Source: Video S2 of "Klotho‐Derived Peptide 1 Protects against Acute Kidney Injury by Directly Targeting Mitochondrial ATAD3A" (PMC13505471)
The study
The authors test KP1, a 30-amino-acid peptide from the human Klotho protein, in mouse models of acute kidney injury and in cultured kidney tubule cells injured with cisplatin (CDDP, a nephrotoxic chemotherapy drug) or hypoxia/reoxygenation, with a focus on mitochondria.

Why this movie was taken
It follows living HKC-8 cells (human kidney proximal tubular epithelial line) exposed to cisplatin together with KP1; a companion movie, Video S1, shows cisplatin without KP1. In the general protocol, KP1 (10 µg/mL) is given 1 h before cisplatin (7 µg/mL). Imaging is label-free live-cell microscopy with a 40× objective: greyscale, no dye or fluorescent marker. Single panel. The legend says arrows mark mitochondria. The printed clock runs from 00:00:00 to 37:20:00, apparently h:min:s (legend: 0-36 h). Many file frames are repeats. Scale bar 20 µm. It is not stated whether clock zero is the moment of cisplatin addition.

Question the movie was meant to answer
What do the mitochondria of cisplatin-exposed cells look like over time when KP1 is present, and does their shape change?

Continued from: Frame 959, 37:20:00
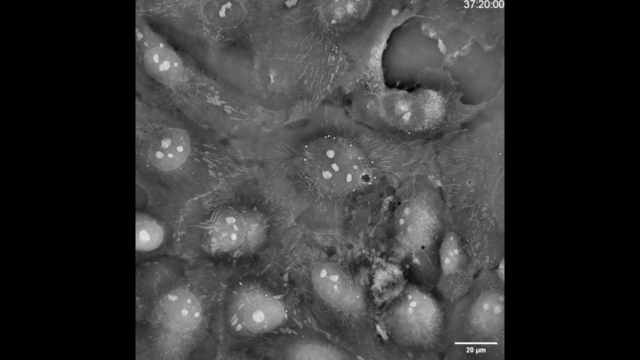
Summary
Tubule cells spend mitochondrial ATP on work such as adhesion and movement, while fusion and fission set mitochondrial shape. Here the cells stayed active throughout. One thick cell divided at 00:10-00:40, briefly into three bodies, leaving a mononucleate daughter (the later central cell) and a binucleate one. Two more divisions are probable, at the left edge (03:00-04:00) and lower left (06:10-07:10), and another cell cleaved at 26:20 with both daughters surviving. Cells migrated, opened and resealed gaps, and contracted reversibly; the upper-right dome at 30:20 flattened by 35:10 without dividing.

In most readable flat cells, the presumed mitochondria remained threads or short rods. The central cell's rods clustered and spread without a clear change in length (14:00-18:10), then lengthened from about 1.6 to 1.9 µm after 25:00. In contrast, the one-nucleolus cell, probably post-mitotic, developed stouter bodies by about 16:00 and round or ring-like ones from about 16:30. Wide bodies (over 1.3 µm) rose from about 15% near 8-9 h to 40%, then fell to about 22% after 30 h.

One cell collapsed between 33:40 and 33:50 and later broke up, most likely by apoptosis. The central cell's fluid spaces (35:20-37:20) were transient. Most cells were alive at 37:20.

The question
The movie answers this partly. With KP1 present, mitochondrial shape changes, but unevenly, without general swelling or fragmentation in readable cells. Slender rods or threads predominate in flat cells at 12:30, 20:30 and 30:20, and elongated profiles (more than twice as long as wide) rise modestly, from about 31% near 1 h to 40% near 34 h, although a focal shift may contribute late. The exception is clearest at 20:30, when round and ring-like bodies fill part of the one-nucleolus cell; it recovers in part, and milder rounding appears in neighbours.

In the companion cisplatin-only movie, measured the same way, the profiles are shorter: about 26% elongated near 1 h and 30% near 34 h. That fits the idea that KP1 preserves longer mitochondria, but the two fields already differed at the start, so one field each does not establish protection.

Organelle identity is inferred without a marker; in holotomography, another label-free method, mitochondria and lipid droplets are distinguishable (PMC6922317). Thick cells hide theirs, and cisplatin timing is unstated. Shape does not report membrane potential or ATP production. Replicate fields are needed.

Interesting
First, round, ring-like organelles arose in a cell beside others with slender rods, then became scarcer. Cells may differ in cisplatin load or mitochondrial damage. The difference is clear; swelling is only moderately likely, since vacuoles or lysosomes look similar. Imaging TMRM with mitochondrial-matrix and LAMP1 reporters would identify them and test membrane potential.

Second, the first division cleaved abnormally, yet its binucleate daughter was still alive and attached many hours later, and another cell divided after about 26 hours. Existing aneuploidy of the line, or cisplatin damage, could explain the first; low damage, repair or checkpoint escape the second. I am confident of both divisions, but not of the causes. FUCCI with histone and 53BP1 reporters, with and without cisplatin and KP1, could separate these.

Third, the cell that died had shown broad, pale nucleoli since about 29:50. Nucleolar stress could precede death, but this is one cell, and focus or thickness could mislead, so confidence is low. Tracking a fluorescent nucleolar protein alongside a caspase-3 reporter in many cells, with nascent-rRNA labelling in matched samples, would test whether nucleolar change predicts apoptosis.

